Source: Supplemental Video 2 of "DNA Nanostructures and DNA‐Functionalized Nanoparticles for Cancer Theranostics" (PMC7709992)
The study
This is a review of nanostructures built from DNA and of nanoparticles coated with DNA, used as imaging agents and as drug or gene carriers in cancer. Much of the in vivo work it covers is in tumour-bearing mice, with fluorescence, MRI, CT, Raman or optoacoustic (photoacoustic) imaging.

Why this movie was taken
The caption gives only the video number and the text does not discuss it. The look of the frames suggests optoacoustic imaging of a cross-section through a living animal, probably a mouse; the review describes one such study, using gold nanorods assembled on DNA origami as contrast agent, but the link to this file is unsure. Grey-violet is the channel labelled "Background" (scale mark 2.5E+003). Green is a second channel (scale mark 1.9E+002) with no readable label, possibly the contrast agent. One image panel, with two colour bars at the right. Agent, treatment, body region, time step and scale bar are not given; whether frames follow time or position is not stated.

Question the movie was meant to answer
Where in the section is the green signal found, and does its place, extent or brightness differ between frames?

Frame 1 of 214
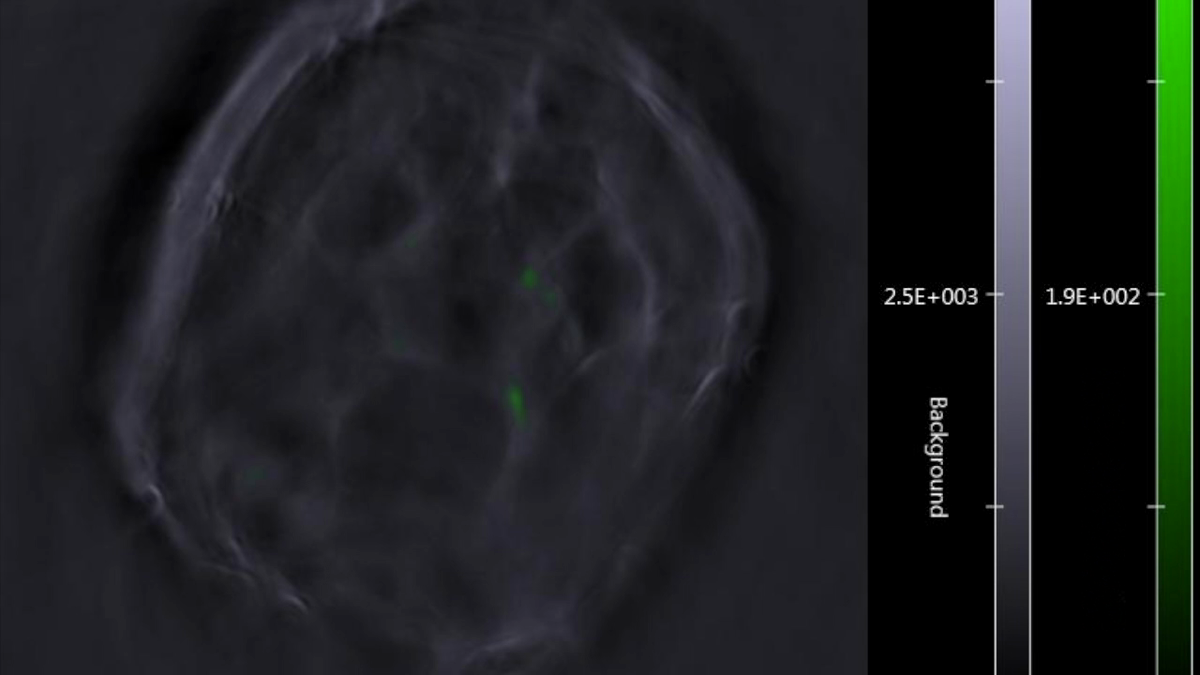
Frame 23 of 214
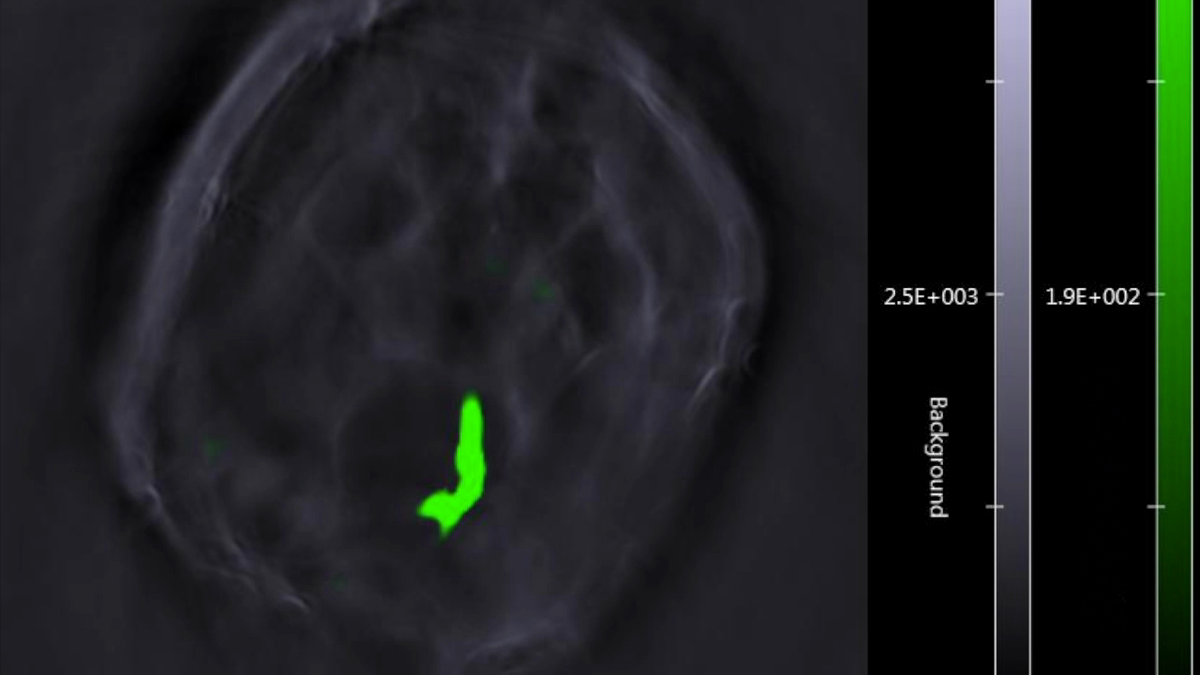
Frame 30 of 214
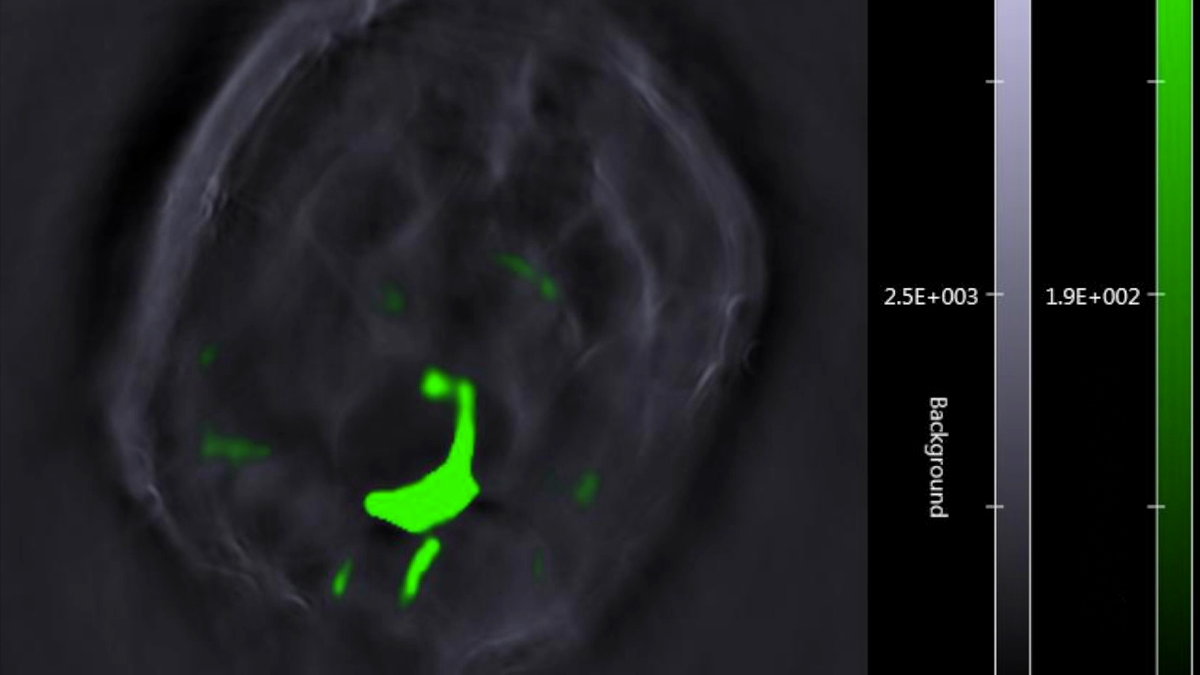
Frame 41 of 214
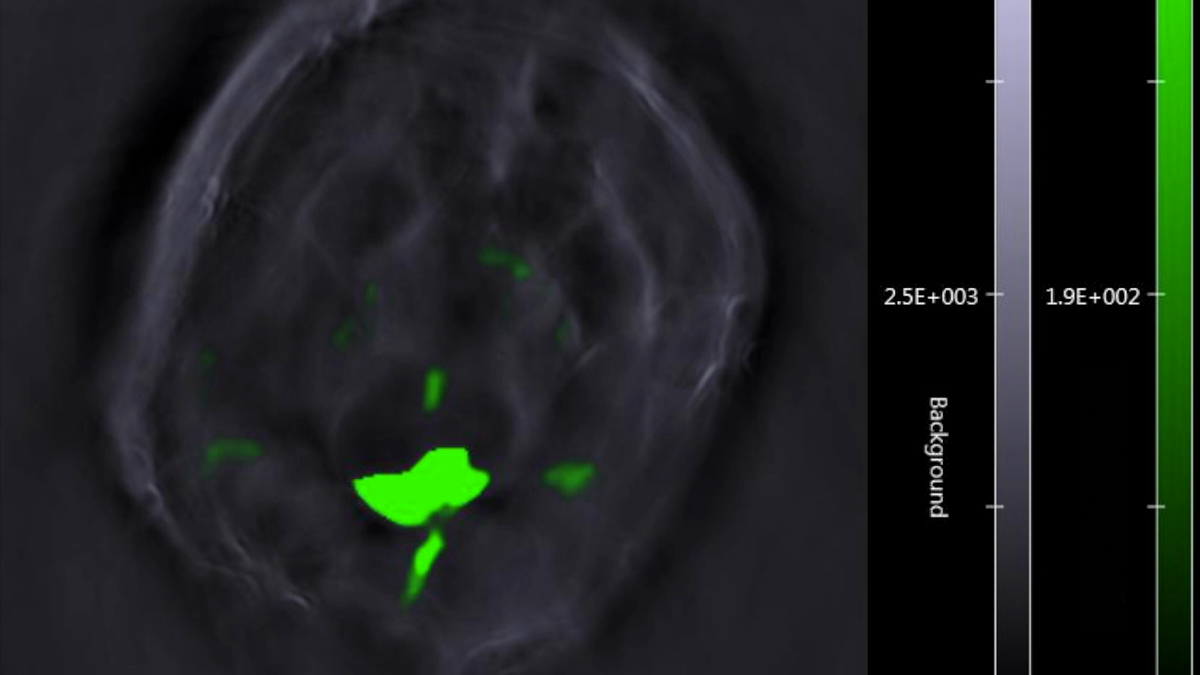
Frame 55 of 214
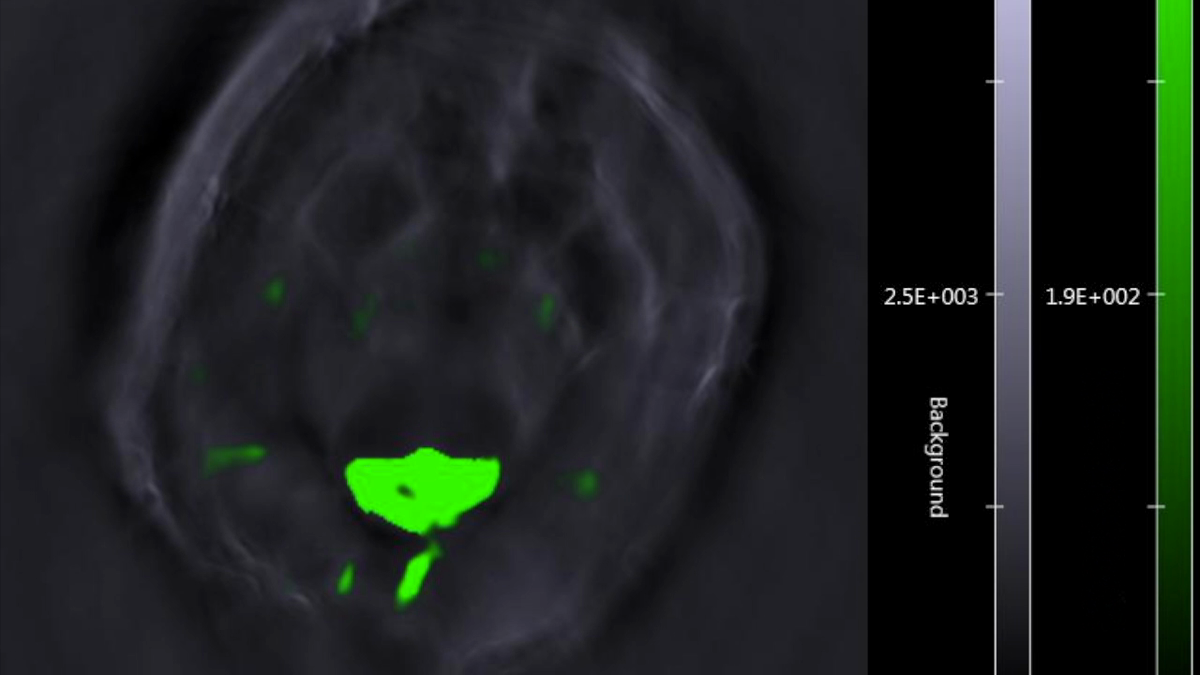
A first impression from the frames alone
The column appears before the spot that was taken for its inlet. Frames: at frame 23 the column already reaches the top of the scale, but its upper end stops inside the lumen with no link to the margin. The spot near that margin is seen by frame 30, set to one side and joined to the column by a short bridge, and it outlasts the column to frame 41. Established: ureters deliver urine as peristaltic boluses, and dense contrast can sink through lighter urine. Inference: a bolus may have entered outside this plane, sunk as a plume, and been followed by a second, weaker pulse or a curl of recirculating fluid at the spot. The summary's fixed inlet is therefore only one reading. If real, this would be a label-based view of an individual ureteral jet and its sinking plume.

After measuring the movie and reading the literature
Dye probably enters mouse bladder as a plume
In one unlabelled optoacoustic movie, probably of a mouse bladder, a bright column reaching the upper wall appears one image before a separate spot on that wall, so the spot was not the first visible source; why is untested.

Contrast cleared by the kidneys must reach the bladder through two small openings, in squirts driven by the ureters (established knowledge). Does this movie show such a squirt, and was the bright spot on the upper margin its inlet?

What cannot be tested comes first. There are no time stamps, raw pulses, neighbouring planes or named agent, and only one event in one animal. My test for a shared scan between this movie and the kidney movie gave no support.

The sequence is there, over about 60 distinct images each repeated three or four times. A faint streak appears at frame 19. At frame 23 a full-scale column leads to a pool, while the future spot position reads no more than compression ringing. One image later, frame 26, the spot is present and separated from the column by a near-background gap. At frame 30 they are bridged, by 37 the spot stands alone, and by 51 it is gone. The spot was therefore not the first visible source, though this rests on a one-image lag.

One part fails. The frame 23 column does not stop short in the lumen: its tip lies at y 388, and the compartment's edge there measured y 386-393 in 6 of 6 earlier images. Only the frame 19 streak lies clear of the wall, about 35 pixels below it, and it is faint. That streak still allows entry outside the plane.

The simplest reading is a sustained plume from the upper wall whose visible origin changes. Signal shifts left in 6 successive images, which favours one wandering flow. Column and spot coexist in two images, which favours two sites. I cannot choose. A single bolus is unlikely to be resolved: a comparable study needed 17 seconds per multispectral sample, though this movie's rate is unknown. An artefact remains possible: five specks outside the compartment rise at frame 26, and two are as transient as the spot, although those two are at least five times weaker.

Bladder is inferred. In Video 3, crescents resembling renal cortex brighten just before this compartment fills.

The passages I read in the source paper never discuss the video, and its supplement is a title page; the figures opened do not show it. The nearest opened work, PMC3266258, follows dye from cortex towards the ureter, and clinical ultrasound abstracts describe ureteral jets. What is left as new is one example of expected physiology, plus a modest correction about the inlet. Raw pulses from frames 19 to 30, or volumetric imaging with Doppler, would decide between one inlet and two.

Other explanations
1. First reader's reading: one bolus entering out of plane, sinking, then a second weaker pulse or recirculation (0.15). For: isolated frame 19 streak; spot separate at frame 26; coexisting peaks. Against: the column is at the wall edge at frame 23; it persists over four distinct images (23, 26, 30, 34); the spot reaches 200 against a scale top near 207, so it is not clearly weaker. A comparable mouse study needed 17 s per multispectral sample; if that applies here, single jets would blend.

2. Reconstruction or unmixing artefact makes the spot (0.1). For: five off-lumen specks larger than 60 px pass 25 at frame 26 after reading 12 or less at 23; two of them, (549,285) and (540,568), are transient like the spot, below half peak by 37; one, (342,576), reaches 133. Dark shadows flank the pool. Against: the two transient specks peak at 39 and 34 against the spot's 200, and neither joins the column.

3. Wavelengths taken in sequence while the plume moved could distort single images, especially frame 19. Not testable without raw data; not given a separate probability.

One versus two inlets is left open: leftward shift of the column itself (x 473, 469, 464, 436 at y 400 in frames 23-34) favours one moving flow; two coexisting peaks favour two sites.

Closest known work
Nearest opened: PMC3266258 (passages). Same: optoacoustic cross-sections of mice, renal dye in green, cortex to renal pelvis towards the ureter, one slice at a time. Differs: no bladder or ureteral inflow in the passages read. Left as new: an example of probable bladder inflow in section, with the column seen before the wall spot.

PMC7250811 (passages): IRDye clearance, cortex versus pelvis; kidney only in the passages read.

PMC12021062 (passages): DNA origami with a photoacoustic quencher and renal excretion; no bladder plume in passages read.

PMC11528052 (opened, no match for bladder or ureter).

Not opened, abstracts only: PMC12988832, photoacoustic swine ureter with methylene blue; PMC8546741 and PMC10332735, clinical ultrasound of ureteral jets.

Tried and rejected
File frames as time points: rejected, 3-4-fold repeats. Right-hand wall speck of frames 1-19 as inlet: rejected, it precedes the agent and drops to 3 at frame 23. Sub-threshold spot or link at frame 23: none above ringing of about 7; the same measurement finds 113 at frame 26. Gap between column and wall at frame 23: not upheld in 6 of 6 edge measurements. Ray-based edge alone was erratic (wall crest jumps to y 355 at 50 degrees), so it was replaced by vertical profiles. My earlier statement that most off-lumen specks persist was too strong: two of five are transient. Linking Videos 2 and 3 by background fluctuation: no lag-0 correlation. A check failed for memory.

